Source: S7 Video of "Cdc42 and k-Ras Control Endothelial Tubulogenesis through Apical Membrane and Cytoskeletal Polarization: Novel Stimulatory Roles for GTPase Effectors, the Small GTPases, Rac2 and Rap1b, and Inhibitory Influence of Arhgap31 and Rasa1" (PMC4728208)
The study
The authors suspend human umbilical vein endothelial cells as single cells in 3D collagen type I gels and test, mainly by siRNA knockdown, how small GTPases, their effectors and their regulators affect the behaviour of the cells and the formation of tubes with lumens.

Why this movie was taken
It belongs to a real-time series comparing control siRNA with knockdown of individual regulators. Here the cells were treated with siRNA against Rasip1, a protein that acts downstream of Ras and Rap GTPases. They are in serum-free medium with defined growth factors (including SCF, IL-3, SDF-1α and FGF-2). Single panel, transmitted light, greyscale, no fluorescent marker; 20X objective, one field followed over 72 h. Cells above or below the focal plane look blurred. Played at 7.7 frames/s; the frame interval is not stated, and no clock or scale bar is visible.

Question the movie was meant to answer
How do endothelial cells with reduced Rasip1 move, change shape and interact in the gel over three days, and what structures, if any, do they form?

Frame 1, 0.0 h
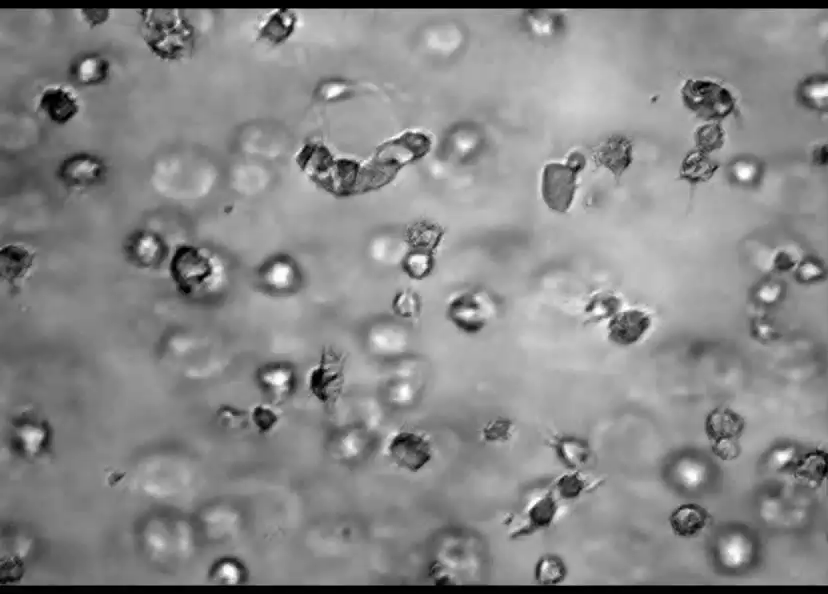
These human endothelial cells begin as a scattered population in collagen I and must build tubes by self-assembly. In other work, they grip collagen mainly through α2β1 integrin, cut paths through it with the membrane protease MT1-MMP, and use Cdc42 and Rac1 signalling to polarise and to fuse internalised vesicles into a lumen. Neighbours then join through junctions, while SCF, IL-3, SDF-1α and FGF-2 support survival and morphogenesis. Rasip1 acts downstream of Ras and Rap GTPases; in other endothelial systems it works with the RhoGAP Arhgap29 to restrain RhoA contractility and is needed for lumens. Reducing it tests whether cells can still invade, connect and hollow out.

At this first frame most cells are still single or in twos and threes, and rounded, so there is no network. Attachment to the matrix has probably begun, since many cells bear short, spiky protrusions, and a joined pair has already stretched out with processes at its ends. One curved chain of several cells is the most advanced assembly. Pale areas within it could be early vacuoles or lumen space, but refraction by thick cells looks similar, so a lumen cannot be claimed. Knockdown efficiency cannot be seen here, and some cells may retain Rasip1.

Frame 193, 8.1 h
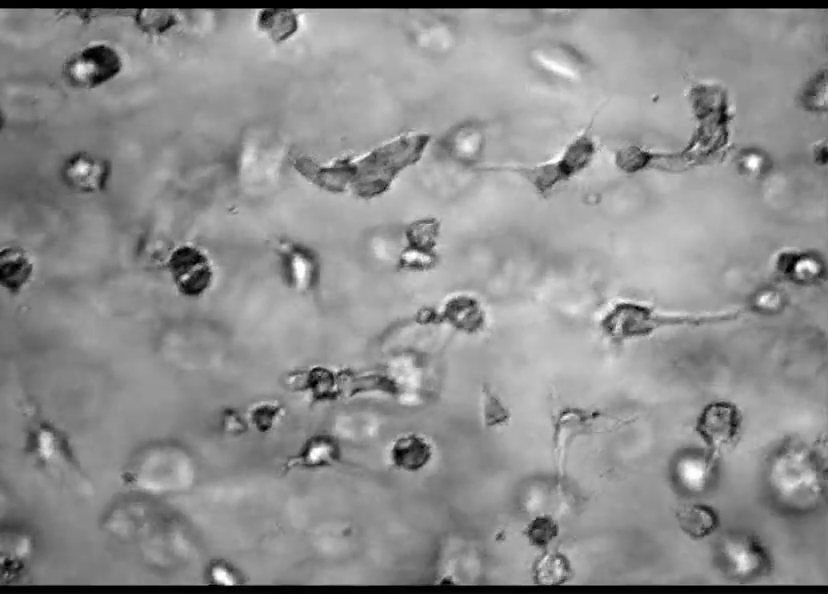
The Rasip1-depleted cells are becoming motile and starting to link up, so polarised protrusion does not appear to be blocked. Thin processes form mostly late in the interval: a cell that was rounded until about 4 h sends out one long, straight extension by 6.8 h, which now nearly reaches a neighbour. Others carry slender or branched processes, and rounded cells below the curved chain have drawn into a short row. Actin-driven protrusion along collagen, with local MT1-MMP proteolysis, probably underlies this.

Extension is reversible. The pair stretched at the start has lost its long ends, and the curved chain drew together before lengthening again. Its pale areas faded within about 3 h, which argues against a stable lumen there. Contractility released from Rasip1–Arhgap29 restraint could favour such retraction, but ordinary endothelial cells also probe and withdraw. Many cells remain round, and no clear lumen is visible, though it is early for one.

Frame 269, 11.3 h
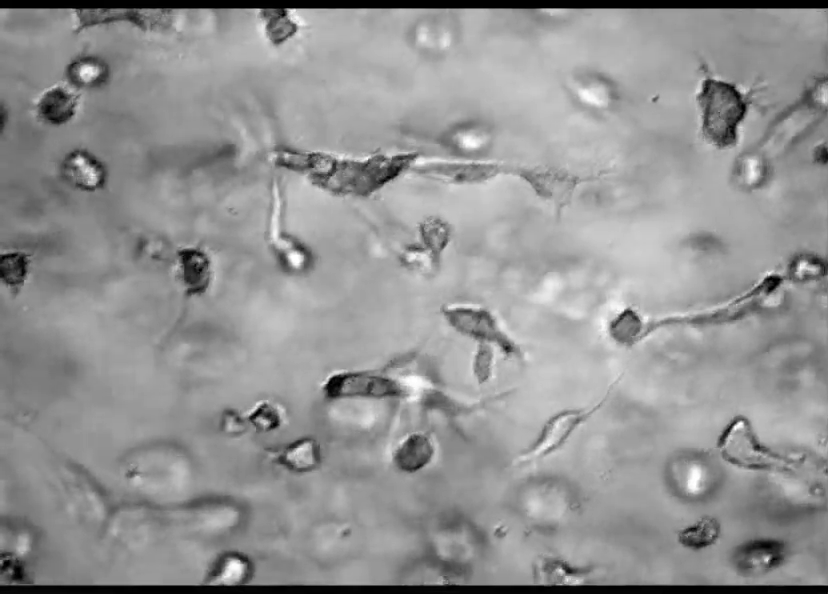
The Rasip1-depleted cells are now joining into cords, so guided protrusion and cell–cell attachment both work despite the knockdown. The clearest case is the pair beside the curved chain: its thin process reaches the chain by about 9.2 h, then cell material spreads along it until chain and pair form one continuous strand by 11.3 h. At the chain's other end, a cell below sends up a long process that meets the tip at around 9.7–10.3 h. A small triangular cell likewise extends to a larger neighbour, and its body is drawn up against it by 11.3 h, which suggests that the contact bears tension, probably through cadherin junctions coupled to actomyosin.

Contraction also undoes shape: the L-shaped group near the upper right pulls in its long arm by 10.3 h and becomes a compact, spiky mass. The strands remain slender. Small pale compartments in two of them could be vacuoles or nuclei, and no continuous lumen is evident.

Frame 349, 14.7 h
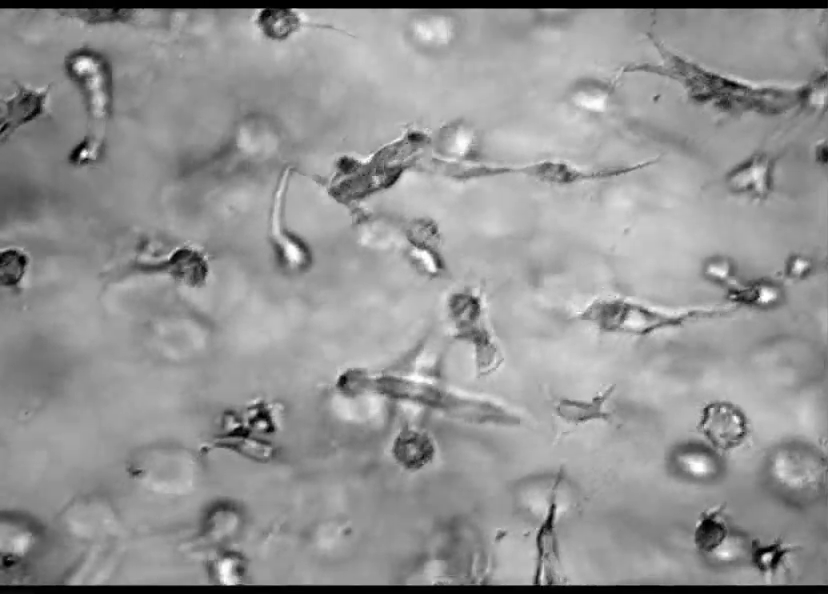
The Rasip1-depleted cells keep making contacts but do not hold many of them, so the weak step now looks like stabilising connections rather than protruding. The central strand lengthens and reaches the spindle-shaped cell beside it by about 13.0 h, yet by 14.7 h a gap separates them and that cell is small and angular. The pair above sends a thin process to the same strand by 13.6–14.2 h, then withdraws it. The curved chain bunches up, leaving only a fine thread to the process that met its tip earlier. Excess actomyosin tension on immature junctions or matrix adhesions could explain this, though control cells may also swap partners.

Assembly continues elsewhere: the compact upper-right mass re-extends branched tips and joins cells at the edge, so its contraction was temporary, and two rounded cells at upper left become one column. A pale compartment at the end of the right-hand strand could be a vacuole, but no continuous lumen is evident.

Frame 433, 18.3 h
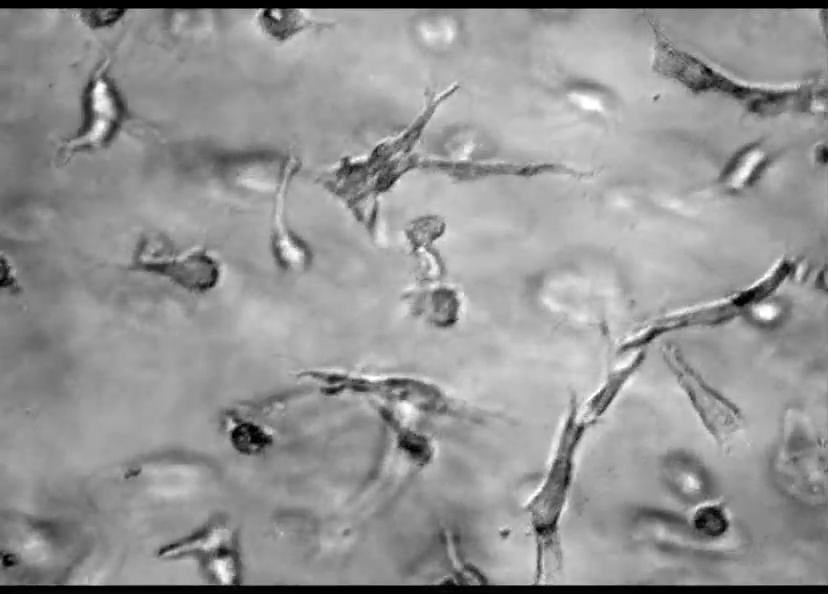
The Rasip1-depleted cells now assemble their longest cord so far, by cells polarising toward one another and joining end to end. The small angular cell that parted from the central strand spreads three prongs, then by 16.5 h narrows along the line between the right-hand strand and a cell below. The lower cell's tip reaches it by 17.1 h, and by 18.3 h it bridges both. Collagen tension may guide this alignment. A once-rounded neighbour also points a tapered process at the join, without clearly attaching.

The central curved chain's long arm shortens and appears to separate as a lone spindle at 16.5 h, then rejoins by 18.3 h. This softens my earlier view: connections are labile but recoverable, and partner swapping may explain some losses.

Lumen formation still lags. The pale compartment in the right-hand strand disappears by about 17.1 h as its cell elongates, so it was not a stable lumen, and the new cord remains slender.

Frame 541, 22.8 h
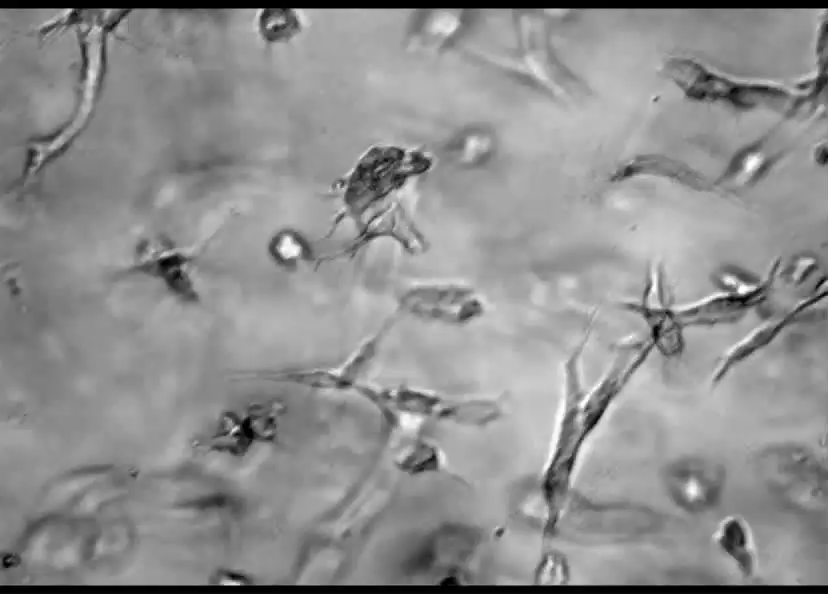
The Rasip1-depleted cells keep rearranging their partnerships, with cells leaving some groups while joining others. In the curved chain, the long arm thins to a thread at 19.8 h as a thicker portion, probably the cell body, moves outward. By 21.3 h that cell is a free spindle near a neighbour farther right, and the chain rounds into a compact mass, as if released tension let it contract. The row below splits; its upper cell settles beneath this mass. The lower central strand branches toward the other cell by 21.3 h and appears to touch it by 22.8 h.

The tapered cell reaches the right-hand cord at 19.0 h, then shortens against it while a process emerges on the far side. It may be joining or simply crossing at another depth. The cord's lower segment thickens as cells overlap, but its small pale compartments at 20.5–22.1 h fade, so attachment still outpaces lumen formation.

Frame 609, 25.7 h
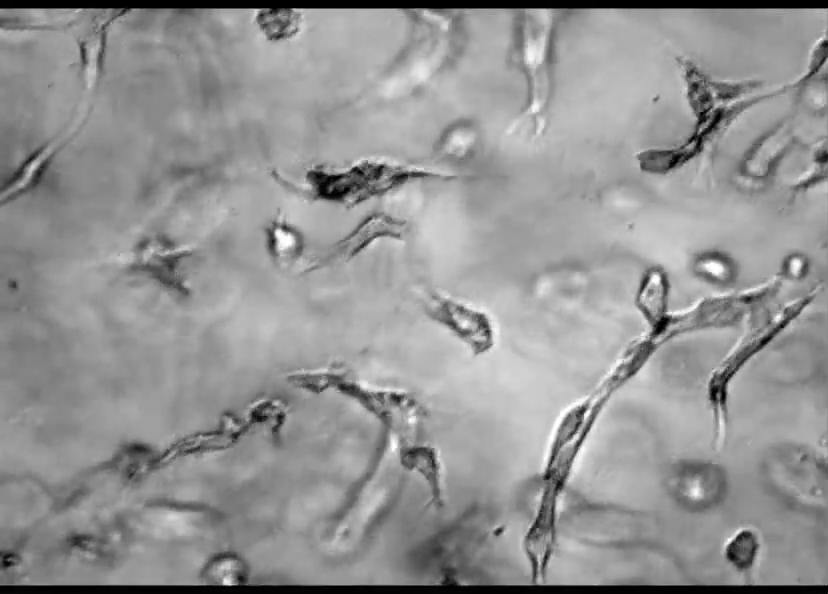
The Rasip1-depleted cells are consolidating one long cord, showing that some connections can now be kept for hours. The right-hand cord absorbs its side process between 24.3 and 25.2 h, extends through a small cell at its lower end, and meets a neighbouring strand above by about 24.3 h. Sustained tension along its axis probably favours this streamlined form over side branches. The tapered cell's bulk shifts across the cord into the far-side process by 23.8 h, yet its base stays attached, so it crossed without fully leaving.

Elsewhere, partner exchange continues. The touch between the lower central strand and the other cell breaks by 23.8 h; the freed cell rounds up and then re-elongates. A lone spindle near the upper-right group seems to move back and join it as a thick arm, while the curved chain's compact mass stretches into a spindle, showing that its contraction was reversible. Pale, lens-shaped areas in the cord may be nuclei or vacuoles, but no continuous lumen is evident.

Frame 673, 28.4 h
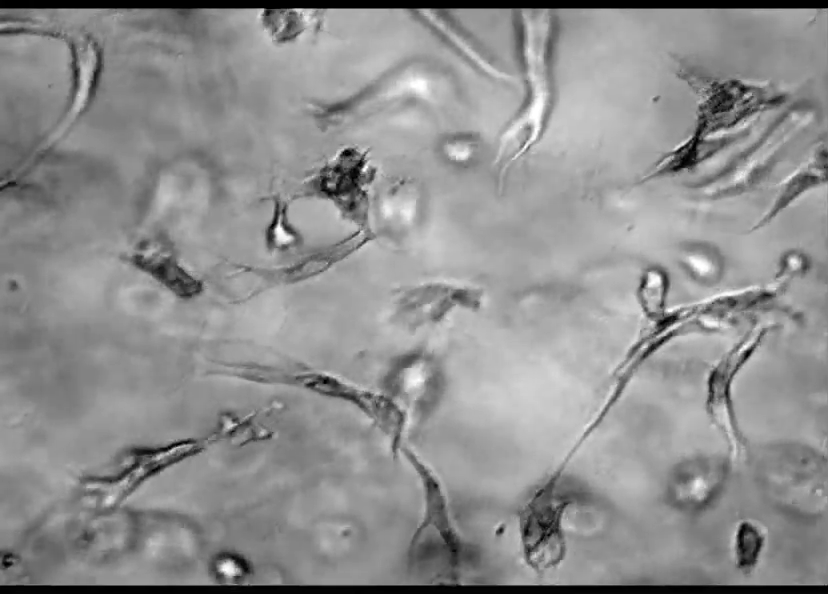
The Rasip1-depleted cells are pulling their long cord apart into unequal parts, so the consolidation I described at 25.7 h was temporary. In the right-hand cord, cell bodies leave the lower segment between about 26.6 and 27.5 h and gather in a compact mass at its lower end, with only a thin thread still linking it to the upper part. Probably the cells contract and migrate toward opposite ends faster than their junctions and matrix adhesions can hold a multicellular strand.

Joining continues nearby. The dark central mass retracts its outer tip, then by 27.5 h bridges to the slender cell below and stays attached. The lower central strand loses its blurred side branch as a similar body appears on the opposite side and rounds up by 27.9 h, probably one cell crossing at another depth.

Pale compartments in the cord's lower mass could be vacuoles, but nothing runs from cell to cell as a lumen would.

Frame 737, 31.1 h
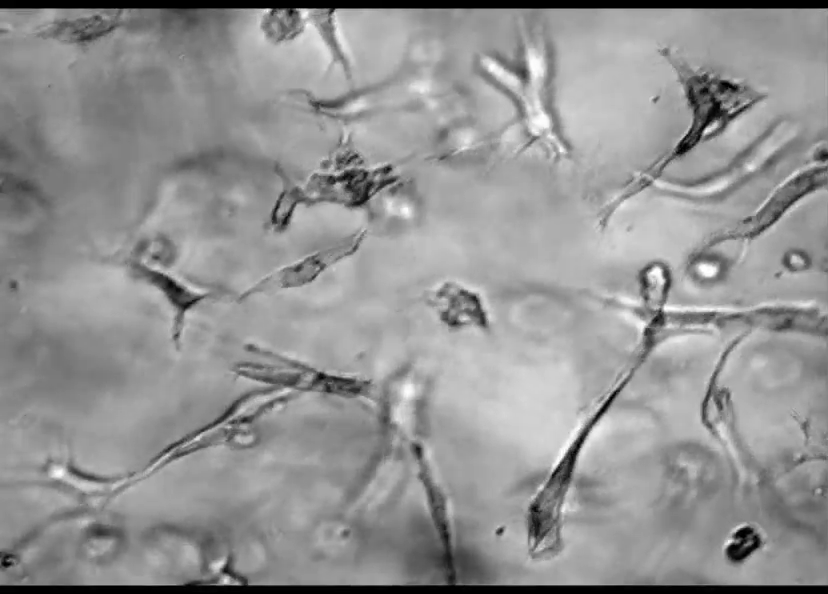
The Rasip1-depleted cells are releasing old contacts and making new ones, and the new ones follow directed protrusion. The slender cell loses its bridge to the dark central mass by 28.9 h, draws in its forked end, and by 31.1 h points a fine tip at the cell on its other side, nearly or just touching it. The lower-left strand lengthens and meets the lower central strand by about 30.6 h. That strand's bend is crossed by a formerly rounded cell that elongates from 29.7 h, so I cannot tell whether its two halves are still joined.

Tension probably sets how quickly links fail: the long curved process at upper left collapses to a small body within about half an hour, suggesting that an anchor gave way under load. The right-hand cord partly recovers, as its lower mass elongates back along the thread, softening my view that it was pulling apart. Its upper arm straightens and thickens, but shows no definite lumen.

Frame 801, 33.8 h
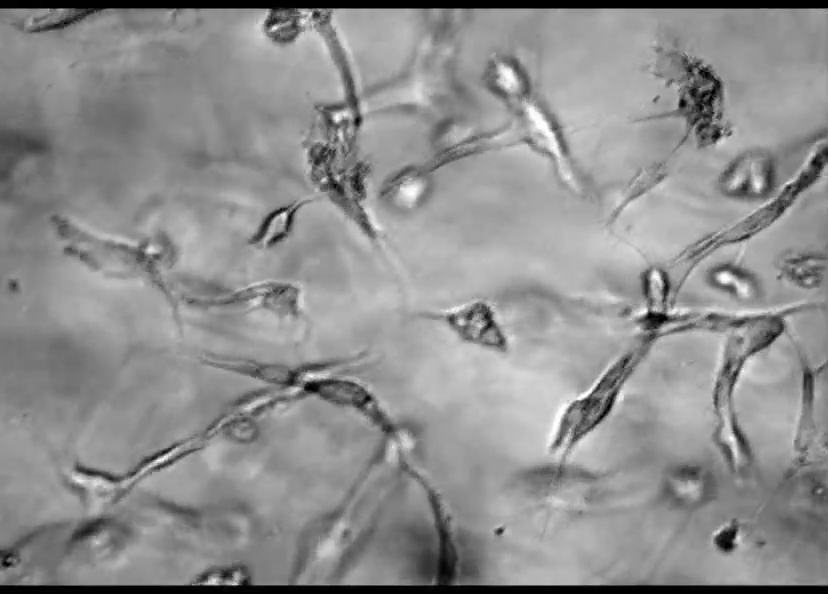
The Rasip1-depleted cells are drawing the right-hand cord back together around its branch point. Its lower cells move up the strand, and by 33.8 h the segment is a shorter, thicker spindle trailing a fine fibre, probably a retracting rear still anchored to collagen. This looks like migration under tension more than detachment, further weakening my 28.4 h view. The slender cell beside it joins the cord's horizontal arm by about 33.3 h and then thickens at the contact, while the strand above sends processes to the branch point by 32.9 h.

The central mass joins the process above it by about 32.5 h, then extends a tip toward the triangular cell, which points back without clear contact. The bend of the lower central strand now looks continuous, so the uncertain link has probably held or re-formed.

Contraction persists: the upper-right group compacts, leaving a thread to its lower part. Pale compartments in the cord's lower segment are conspicuous at 32.9 h but shrink by 33.8 h, suggesting transient vacuoles or passing nuclei rather than a stable lumen.

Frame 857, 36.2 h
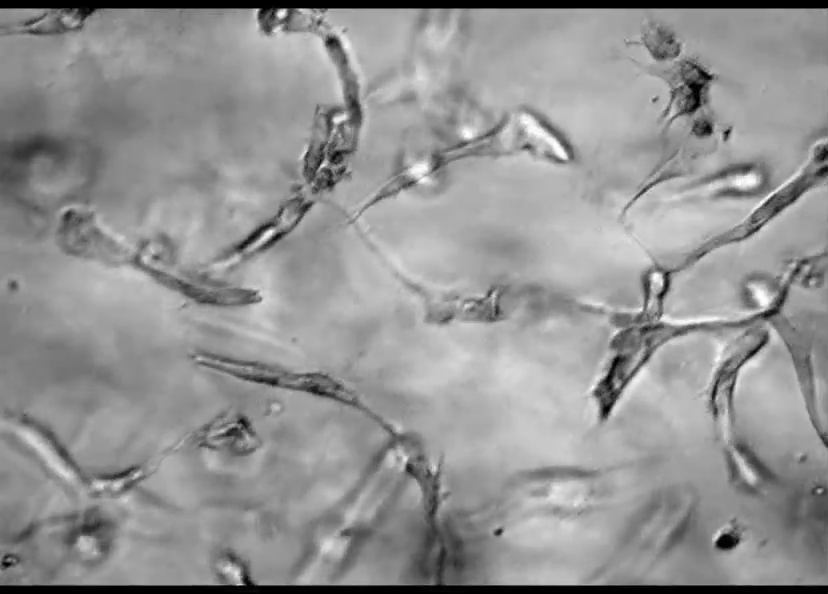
The Rasip1-depleted cells gain a connection on one side of the field and lose one on the other, so links that last hours can still fail. The central mass's fine tip meets the triangular cell's process by about 34.6 h; that cell compacts, then by 35.8 h spreads along the thread, which suggests the contact guides it. The small spindle on the mass's other side grows into a thick arm reaching the strand at left.

The lower-left strand, joined to the lower central strand since about 30.6 h, thins and parts from it between about 35.4 and 36.2 h, and its freed cell bunches up in the gap. The lower central strand itself stays continuous around its bend, which supports my 33.8 h view that those two halves were joined. Tension on one weak junction could explain a break at that single point.

The right-hand cord's lower segment keeps shortening and widening. Pale compartments flank darker cytoplasm at 35.0–35.8 h but then shrink, so no stable lumen is evident. The upper-right mass separates into rounded bodies, either cells dispersing or early fragmentation.

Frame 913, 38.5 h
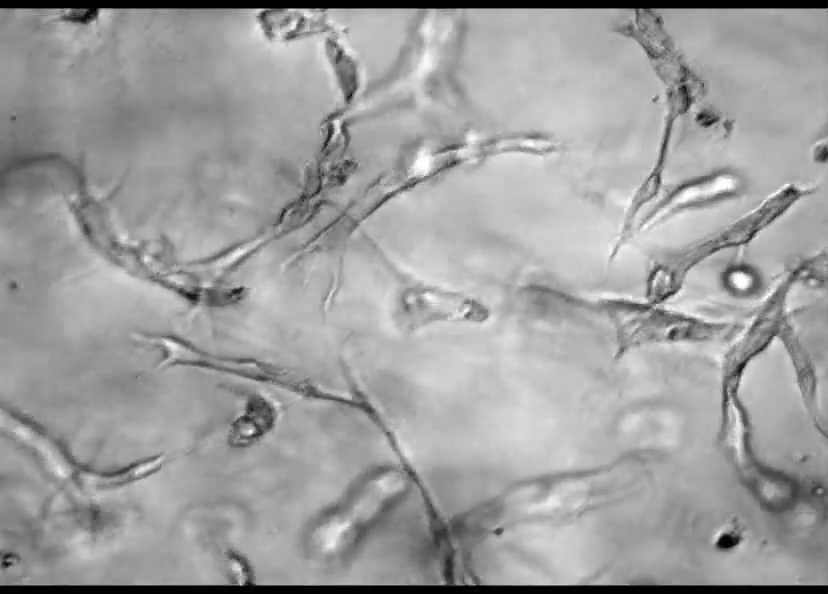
The Rasip1-depleted cells are merging branches at the right-hand cord, while contacts elsewhere still turn over. Its lower segment withdraws its downward tip between about 37.4 and 38.5 h and flattens into the horizontal arm. The slender cell beside it becomes broadly continuous with the right junction by 37.4 h. Contraction that draws cell bodies along the arm would explain this, with junctions there holding the load.

The upper-right bodies re-form a column with a long tapered process, so mass fragmentation, which I raised at 36.2 h, now looks unlikely. The curved spindle near the central mass sends a thread almost to that process by 37.4 h, then retracts it by 38.2 h as its opposite end sprouts forked tips, perhaps a switch in polarity.

The central chain thins and seems to gap above its mass around 37.4 h, but is linked by 38.5 h. Two small pale-centred bodies beside the cord are cells rather than vacuoles: one, the bulk of the tapered cell that crossed the cord earlier, now caps the end of the strand above, and a rounder one gains a thin stalk to that strand by 38.5 h. No continuous lumen is evident.

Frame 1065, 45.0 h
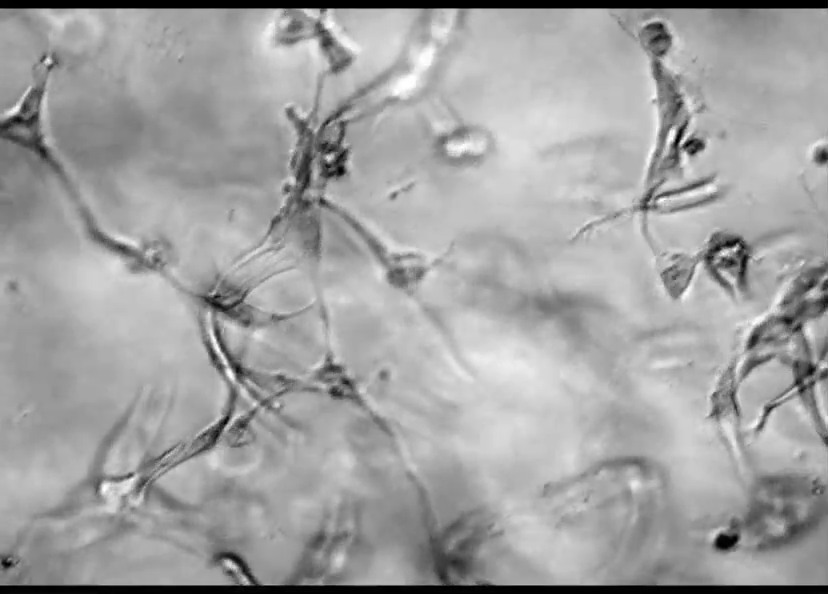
The Rasip1-depleted cells build their most interconnected group so far at the centre while the right-hand cord collapses inward. The left strand reaches the lower central strand by 39.6 h. A thin, sheet-like spread below the central mass sends a process that joins this strand by 40.7 h, and the small dark oval cell bridges to the lower-left strand by 41.7 h, restoring the link lost at about 36 h. The sheet's process narrows to a fine thread by about 43 h, and splayed fibres persist at the nodes, which suggests tension carried by a few drawn-out contacts. The enclosed spaces are gaps of gel, not lumens.

At right, the cells make their clearest attempt at a cavity. A sharply bounded pale compartment appears beside the junction at 40.4–40.6 h, grows about 2.5-fold in area by 41.1 h, then opens and flattens by 41.7 h; an earlier, smaller one at 39.3–39.9 h had also faded. Swelling and collapse within about an hour would fit a large vacuole or early lumen that could not be kept, perhaps under contractile load. The horizontal arm shortens and disappears into a thick junction between 42.8 and 45.0 h, so the load-holding junctions I inferred did not preserve it. The descending arm's pale core shortens as its upper part darkens and frays after 42.8 h, but a lower stretch remains. The stalked round cell is drawn against the compacting cell above.

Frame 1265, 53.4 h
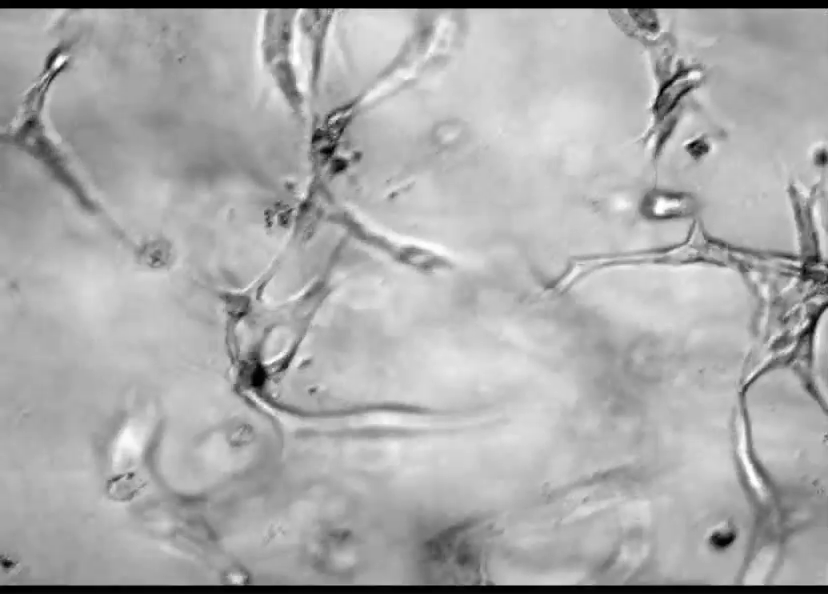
The Rasip1-depleted cells rebuild at the right while the central network comes apart, so the inward collapse I described at 45.0 h was reversible. The two small cells below the upper-right column join the right-hand group by 47.8 h, and from 49.2 h this junction sends a long process into open gel. Its pull may explain why the column's thread is lost by 52.0 h and the column then shortens.

In the centre, the links to the lower-left cell and the downward strand fail between 46.4 and 47.8 h. The remaining cells draw into a compact loop and then extend a new process sideways, as though released tension let them repolarise. A granular cluster left beside the central strand probably marks a dying cell or shed fragments. On the link to the triangular cell at left, a cell body slides into the loop by 47.8 h and leaves a faint, straight trail; from about 50 h the triangular cell grows a new process down that trail. A residual tether, aligned fibres or a tunnel already cut in the collagen could guide it.

The right group's descending arm regains its pale core by about 45.5 h and keeps it to 53.4 h, the best lumen candidate yet, though it is only about a quarter of a rounded cell's width and refraction could mimic it. The loop's round space shrinks after 49.2 h and may simply be enclosed gel.

